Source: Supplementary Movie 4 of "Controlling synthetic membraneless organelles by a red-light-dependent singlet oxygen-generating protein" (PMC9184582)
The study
The authors make droplets (condensates) in vitro from a recombinant protein, RGG-Mfp-3-RGG (RMR), which has a tyrosine-rich mussel foot protein domain between two disordered RGG domains. They add WSCP, a water-soluble plant chlorophyll-binding protein known to generate singlet oxygen when illuminated, and test what light does to the droplets.

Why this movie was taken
To test whether a single chosen condensate can be addressed with light. Two RMR condensates, with 5 µM WSCP in the solution, are held by dual-beam optical tweezers (1064 nm, 80 mW): Trap 1 on the left, Trap 2 on the right. An additional triggering laser (532 nm, 2.5 mW) is aimed at a site on the left condensate only; the right one is trapped without it. Single-panel bright-field view, greyscale, no fluorescent marker; no cells are present. Scale bar 5 µm. No clock is printed; the frame interval, playback speed and moment the triggering laser is switched on are not stated.

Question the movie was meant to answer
Does either trapped condensate change in appearance, shape or size during the recording, and if so where and when?

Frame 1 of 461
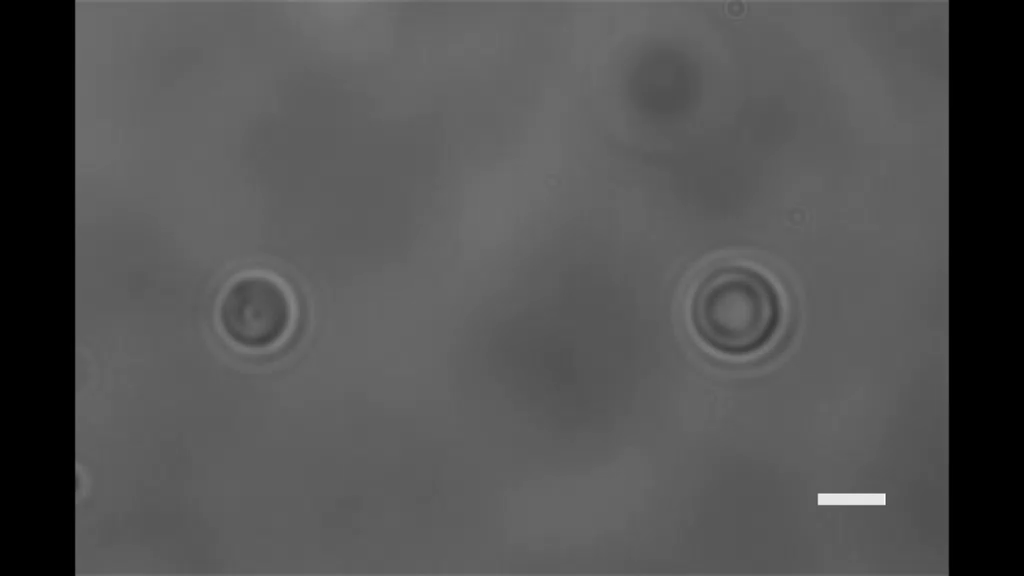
RMR condensates are liquid-like droplets in which disordered, arginine-rich RGG domains hold the protein together through many weak contacts, probably including arginine pairing with the tyrosines of the Mfp-3 block. Such contacts break and re-form constantly, so surface tension rounds the droplet while protein exchanges with the dilute solution. WSCP supplies the light sensitivity: its bound chlorophyll absorbs light and passes the energy to oxygen, making singlet oxygen (PMC5548782) that travels only a short distance before it decays. Tyrosine is one residue it can oxidise, and oxidised tyrosines could crosslink neighbouring chains; damage could instead weaken the contacts and dissolve the droplet. Aiming 532 nm light at one of two trapped condensates tests whether the response stays local, with the other as a control for the 1064 nm trap.

Both condensates are now intact and round, as expected for relaxed liquid droplets, with the left about 5 µm across and the right about 6.5 µm. The left interior is fairly even with a faint central mark, while the right shows concentric rings; this probably reflects different focal heights and sizes rather than different internal structure. Neither shows clear deformation or aggregation, but one frame cannot tell whether the triggering laser is already on.

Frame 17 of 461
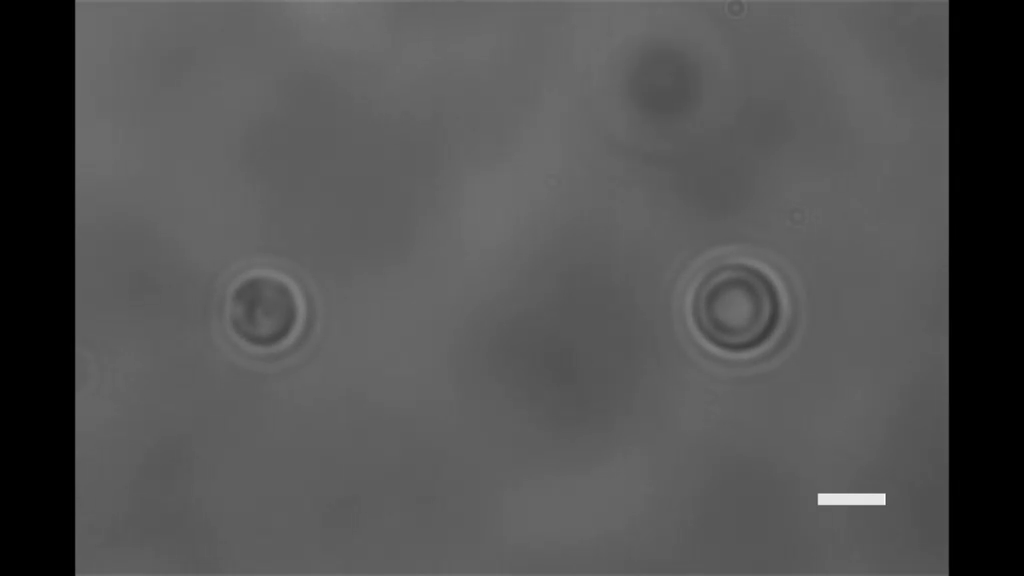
The left condensate has begun to change on one side while its trapped neighbour has not, the first hint of a local response. Between frames 11 and 12 it jumps about 0.5 µm toward the right trap in a single frame and stays there, while its rim is still smooth. From about frame 14 its outer-left flank loses its even bright rim, and by frame 17 that edge looks slightly flattened, with a pale notch in it and a more mottled interior. Its diameter stays near 5 µm.

The jump comes before any clear unevenness, so it is probably the push or heating of the triggering beam switching on, although a trap adjustment would look the same. The one-sided change that follows fits a beam striking that flank, where singlet oxygen from WSCP could be altering protein contacts and so the local density and refractive index. The right condensate keeps its rings, size and position, so the 1064 nm trap alone is an unlikely cause of this rapid change. Crosslinking and local dissolution cannot yet be separated.

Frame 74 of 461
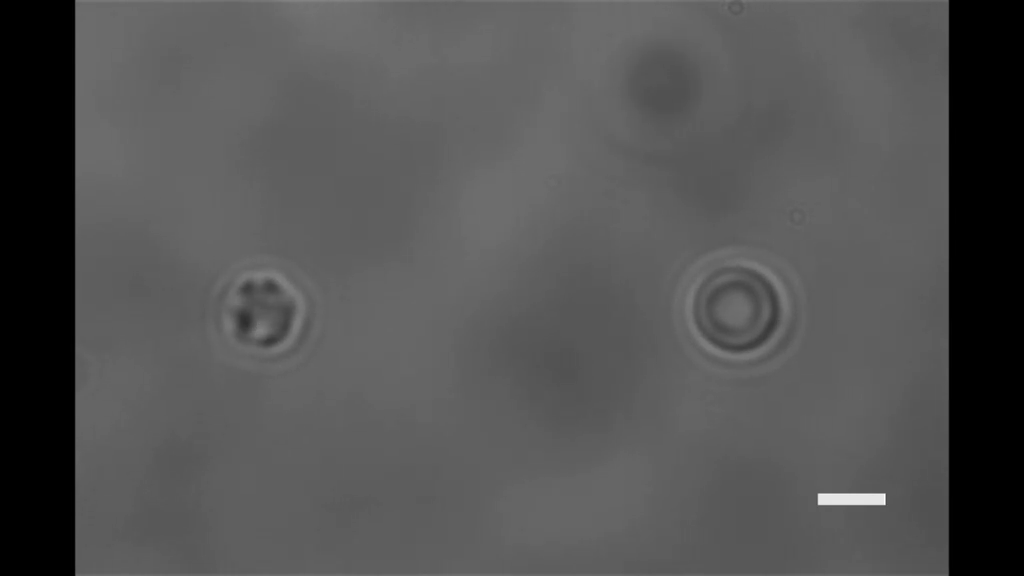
The left condensate is losing its liquid character, and its interior is breaking into regions of different density. By frame 27 dark lumps fill the outer-left and upper parts. By frames 36–45 they reach most of the droplet, and its round outline has become angular. A liquid droplet would round up again under surface tension, so corners that persist to frame 74 suggest a stiffened network. This favours protein crosslinking or aggregation, perhaps through tyrosines oxidised by WSCP-generated singlet oxygen, over simple dissolution, since the diameter falls by only about 4%. The paler gaps may be protein-poor pockets left as chains draw together, but bright-field contrast cannot confirm this.

The pattern then holds fairly steady until about frame 60, but the change is not over. Between about frames 60 and 74 the long dark band along the outer-left flank gathers into one compact, darker lump, and a pale patch opens below it. The protein there is probably still rearranging or contracting, although a partial tilt in the trap could contribute, and local heating by the triggering beam remains an alternative. The right condensate stays smooth and round, so the response is still confined to the targeted droplet.

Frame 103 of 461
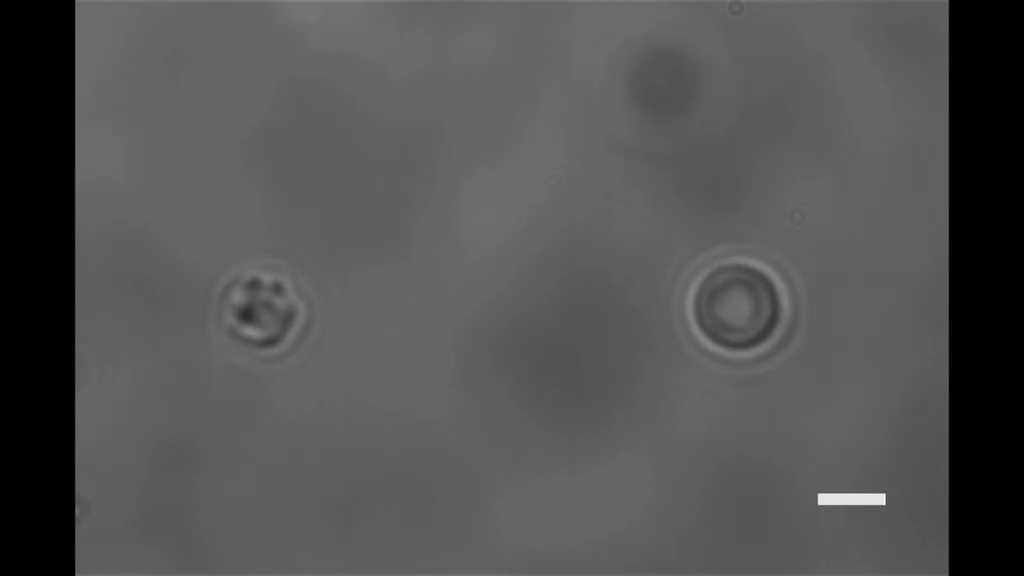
The left condensate now remodels only slightly and behaves like a soft solid rather than a liquid. Its two upper lumps, the dense lump on the outer-left side and the angular corner facing the right trap keep nearly the same arrangement through frame 98, while the pale patches beside the dense lump become more distinct by about frame 86. In a fluid droplet, such regions would be expected to mix, merge or round up. Between frames 98 and 103 the upper lumps and the corner turn roughly 10° clockwise together, which suggests that the condensate is beginning to rotate in its trap as one connected body, although some out-of-plane tilt or local rearrangement is possible.

This supports a crosslinked or aggregated protein network, probably fixed by oxidative chemistry, and the diameter of about 5 µm argues against ongoing dissolution. The slowing could mean that the reactive sites are used up. Bleaching of WSCP is also possible, but its chlorophyll is unusually photostable in other work (PMC5548782), and the laser's state is unknown. The right condensate stays round and smooth; the slight change in its inner rings probably reflects a small height shift in the trap.

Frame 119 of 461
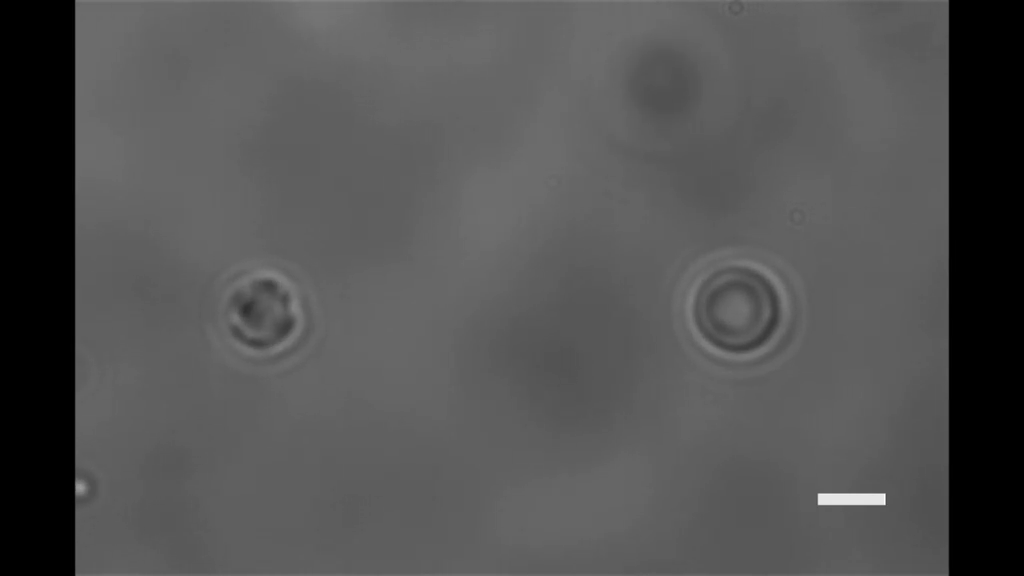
The left condensate is turning in its trap as one stiff, uneven body rather than clearly reacting further. Between frames 103 and 111 its pattern rotates about 20° clockwise, carrying the upper lumps and the corner facing the right trap round together, and it gains a few degrees more by frame 119. A flat rotation does not explain everything: the two upper lumps look less separate, a pale notch opens between them and the corner, and the lower rim becomes one continuous dark arc. Out-of-plane tilt probably contributes, since it could make dense regions overlap in projection, but limited local fusion or network rearrangement is also possible.

A body whose dense regions swing round together must hold them in a connected network. From frame 111 to 119 this arrangement otherwise holds, with no loss of diameter or return to a smooth sphere, so the change still looks irreversible on this timescale, probably because crosslinked chains can no longer flow. The right condensate remains round and smooth; its slightly sharper rings fit a small focal-height change.

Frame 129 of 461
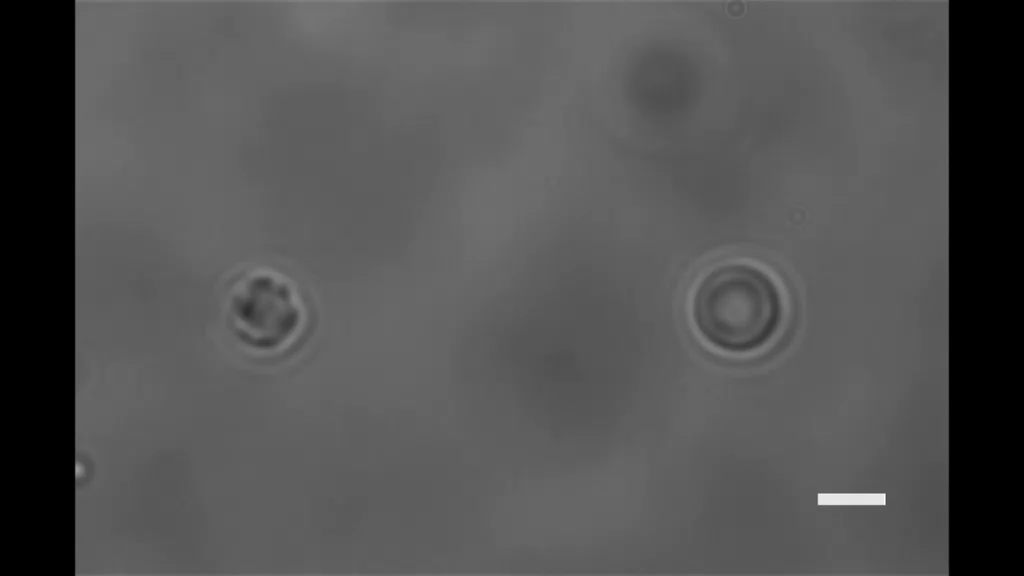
The targeted condensate stays arrested: its dense and pale regions persist side by side, where a liquid interior would be expected to mix and smooth its rim. From frame 119 to 127 the outer-left lump, the upper lumps, the dark lower rim and the pale notch toward the right trap keep almost the same arrangement while the body turns a few degrees counterclockwise. By frame 129 it has swung back about 12° in all, sits roughly 0.2 µm nearer the right trap, and its flank below the notch looks slightly more angular. Because the whole pattern turns together, rocking of one stiff body in the trap explains this better than renewed reaction, though slight local rearrangement cannot be excluded.

With no clear shrinkage or swelling, the protein network seems neither to be dissolving nor visibly compacting, consistent with durable crosslinks or aggregation. The right condensate stays round with intact rings, so the change has still not appeared in it, despite sharing the same WSCP solution and being trapped too.

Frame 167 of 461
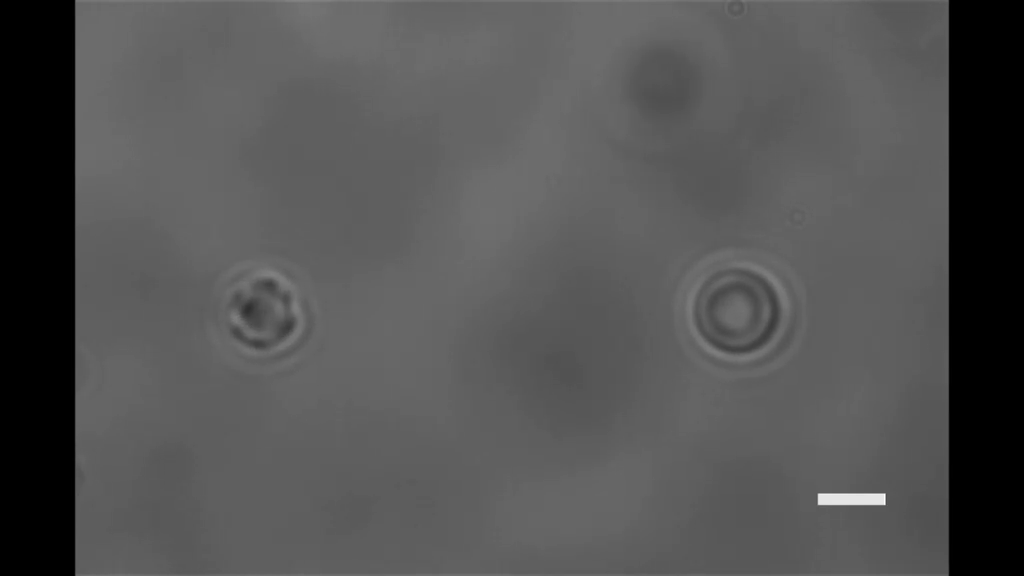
The targeted condensate remains arrested, with no sign that its network is relaxing, dissolving or reacting further. From frame 129 to 167 its outer-left lump, upper lumps and dark lower rim keep the same neighbours, and its diameter stays at about 5 µm. The rocking seen at frame 129 has reversed: the condensate has turned about 12° clockwise again, sits 0.1–0.2 µm back toward its earlier position, and the notch facing the right trap is distinct again. A shape that returns with the same features supports the reading of one stiff body rocking in its trap, and weakens the case for local rearrangement.

Crosslinks that do not reopen would explain this persistence, though dense physical aggregation would look the same in bright field. If the triggering laser is still on, the chemistry has probably run close to completion at the reachable sites. The right condensate remains smooth and round, so no delayed spread of the reaction is visible.

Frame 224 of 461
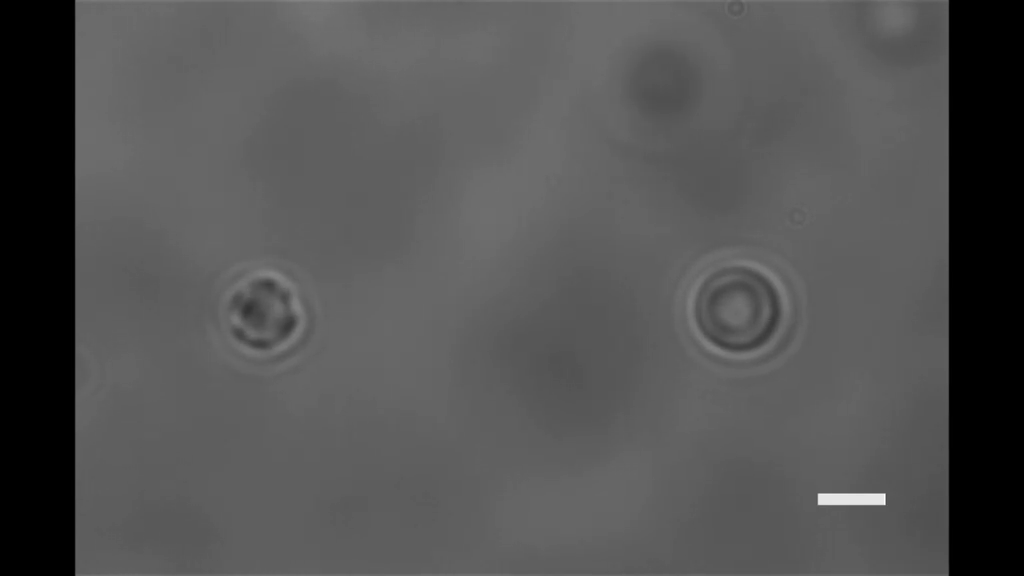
The targeted condensate remains an arrested, uneven body, and I see no second phase of reaction. Through frame 224 its dense outer-left region, upper lumps and lower rim stay distinct, at an unchanged diameter of about 5 µm. From about frame 195 its upper-right outline looks a little fuller and the lumps there slightly more joined. A small tilt in the trap probably explains this, though slow local settling of the network is possible. If the contacts were still exchanging freely, surface tension should by now have erased the internal boundaries, so the protein is probably held by crosslinks or very long-lived aggregation.

The right condensate keeps its smooth round edge and rings; its apparent diameter is about 2% smaller than at the start, which a slow height change could explain. An out-of-focus body, probably an untrapped condensate, drifts into the far upper-right corner by about frame 186, so the surrounding solution is still fluid. No change of shape has spread to the control, consistent with singlet oxygen acting only near where it forms.

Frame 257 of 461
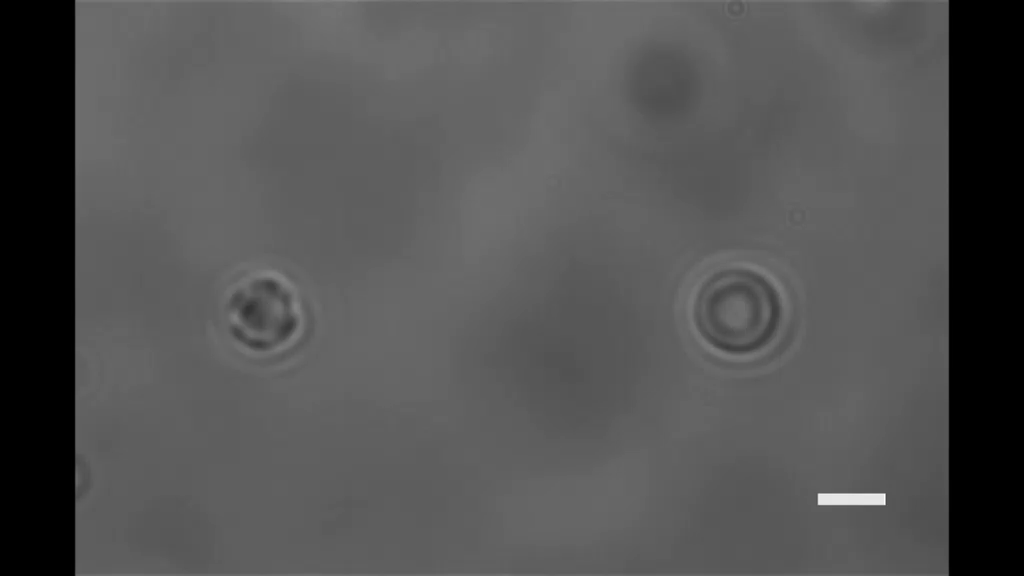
The targeted condensate did not visibly change over this interval. Its dense outer-left region, upper lumps, lower rim and the notch facing the right trap keep the same arrangement through frame 257, at the same diameter of about 5 µm. The fuller upper-right outline noted at frame 224 does not develop further, which fits a small tilt better than slow settling of the network. The protein contacts therefore still show no sign of re-forming a fluid interior, as expected if crosslinks or tight aggregation hold the chains.

The right condensate moves back and forth by only about 0.1–0.2 µm, while its rim and rings stay close to circular. This is probably ordinary jostling in the trap rather than a delayed response. Out-of-focus bodies, probably untrapped condensates, drift back toward the upper-right edge and enter at the lower-left edge, so the surrounding solution remains fluid and the arrest is still limited to the targeted droplet.

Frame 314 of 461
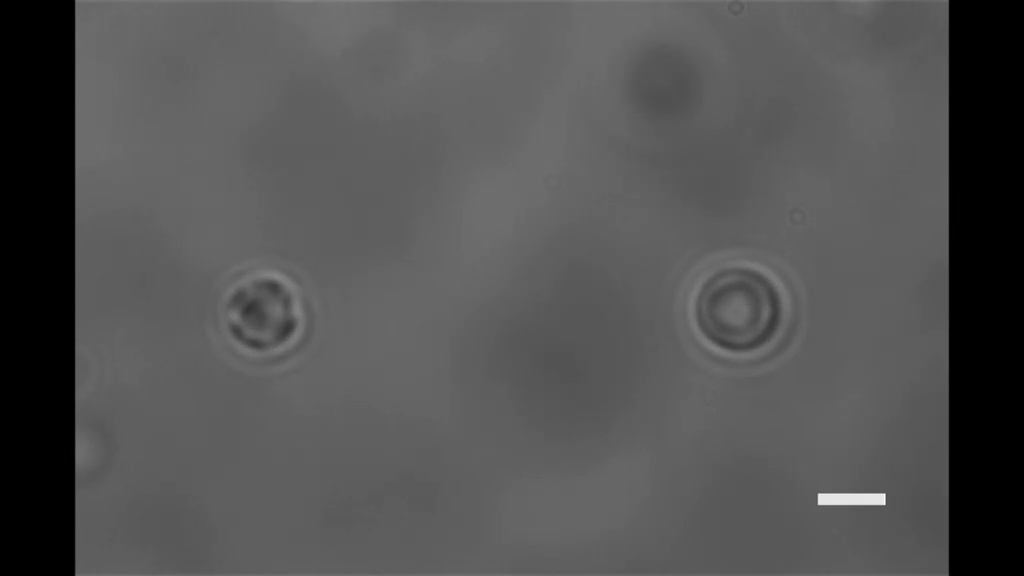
The targeted condensate stays arrested, with no visible change beyond small fluctuations. Through frame 314 its dense outer-left region, upper lumps, lower rim and the notch facing the right trap keep the same neighbours, at an unchanged diameter of about 5 µm. The lumps look crisper in some frames and softer in others without a trend, which fits slight tilt or height changes in the trap rather than new chemistry or slow relaxation.

The right condensate is still nearly circular but may be starting to change. In the last frames of this interval a short stretch of its lower rim, on the side toward the target, looks slightly thicker and darker, and its apparent diameter has slipped about 4% below its starting value. A height shift could cause the size change but would not be expected to darken one spot on the rim, so this could be the first unevenness in the untargeted droplet; it is too faint to be sure. A round, out-of-focus body, probably an untrapped condensate, wanders in at the lower left until about frame 300, then drifts back, so the surrounding solution remains fluid.

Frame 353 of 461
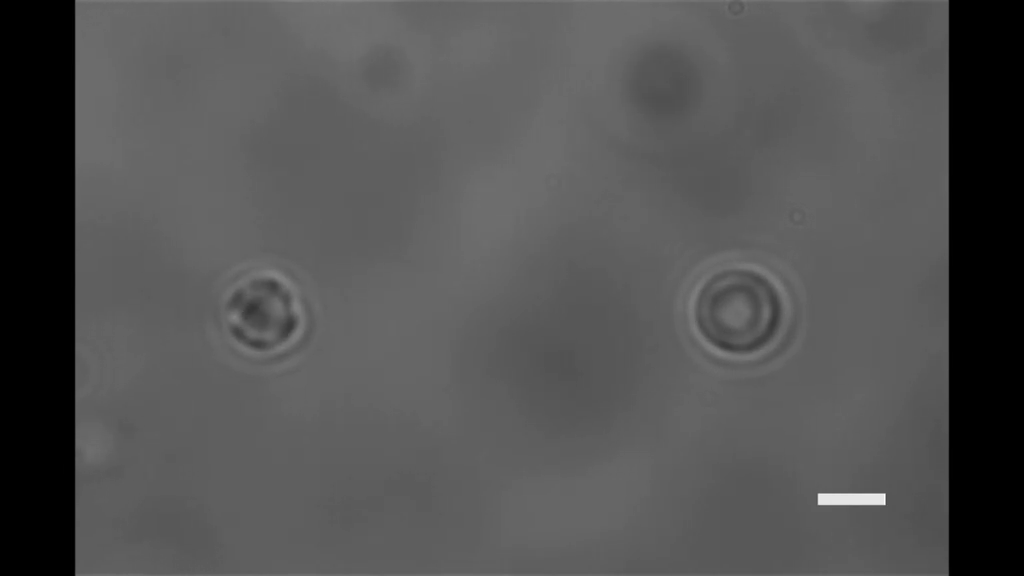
The untargeted right condensate is starting to lose its even rim, while the targeted one does not visibly change. By frames 342–353 a small dark knot is set in the right droplet's lower rim, on the side toward the target, where the rim was smooth at the start. Its outline is still close to circular. A focus change would be expected to alter the rings all the way round, so one fixed knot more likely marks a local change in density. Because WSCP is in the whole solution, weak stray 532 nm light or the imaging lamp could be driving a slow version of the same reaction; ageing or heating in the 1064 nm trap, or a small condensate sticking to the surface, are alternatives.

In the target, the dense outer-left region, upper lumps, lower rim and the notch facing the right trap keep the same arrangement through frame 353, at about 5 µm across, so its network shows neither relaxation nor delayed dissolution. Untrapped bodies, probably other condensates, continue to drift at the lower left and above the target, so the medium remains fluid.

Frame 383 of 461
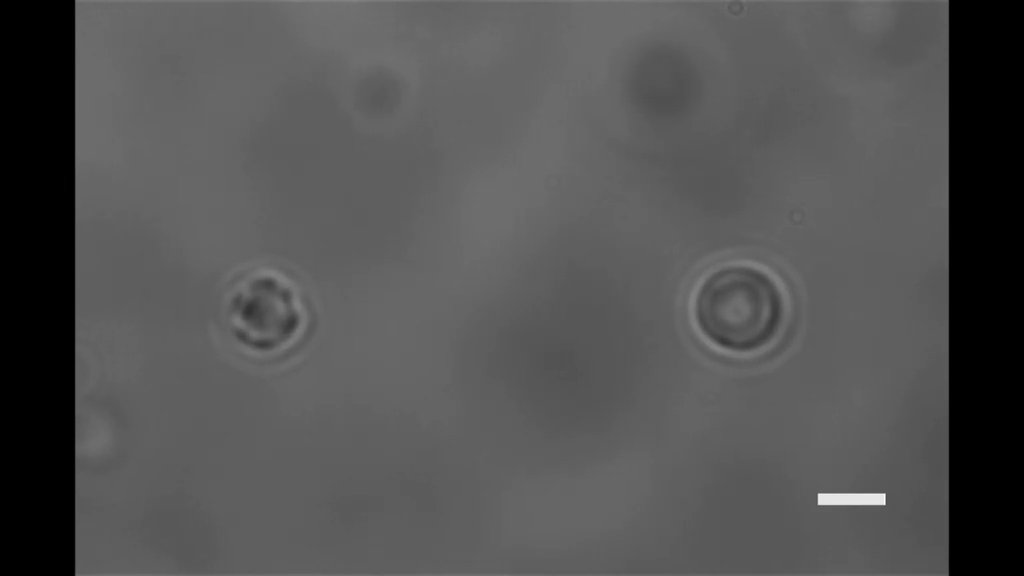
The unevenness in the untargeted right condensate is growing slowly, so it is no longer behaving as a perfectly smooth droplet. The dark knot in its lower rim persists at frame 383, its inner dark ring is kinked and less even, and the outline departs slightly more from a circle. These features keep their places while the droplet jostles, which argues for a local change in its protein rather than a height shift alone. The cause is not visible: slow photo-oxidation by stray 532 nm or lamp light fits, but trap heating or ageing would too.

The targeted condensate remains arrested, with no new reaction or return to a liquid state. Its lumps and the notch facing the right trap keep the same neighbours at about 5 µm across, turned by about 6° at frame 383, so their crisper look probably reflects a small rotation or height change. The untrapped body above the target, probably another condensate, ends about 2 µm closer to it, some 18 µm away centre to centre, so the medium is still fluid.

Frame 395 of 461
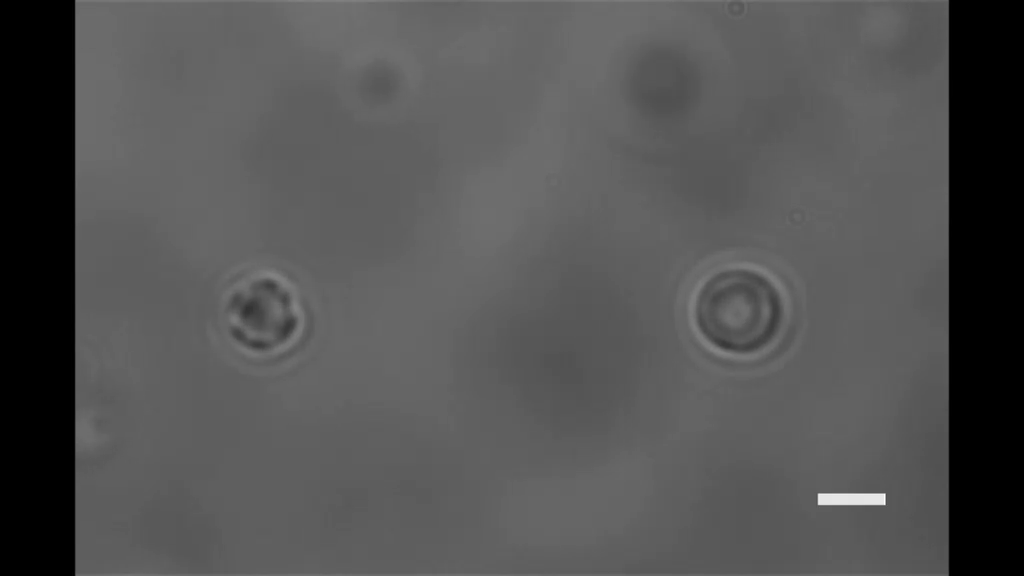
The targeted condensate did not visibly change and remains arrested. Through frame 395 its dense outer-left region, upper lumps, lower rim and the notch facing the right trap keep the same neighbours, at a diameter of about 5 µm. The crisper separation of lumps at frame 383 does not progress, which supports a small height or tilt change over renewed breakup of the network. The chains still show no sign of flowing back into a uniform liquid.

The right condensate shifts down by nearly 0.2 µm, within its usual jostling, while the target moves much less, so the traps have probably not moved together. Its rim knot stays in the same place and its inner ring remains uneven, as expected if these marks belong to the droplet and are not a focus effect. A liquid droplet would be expected to smooth them away, so part of the right droplet may now be stiffening too. The untrapped body above the target moves less than 1 µm away from it, so the solution remains fluid.

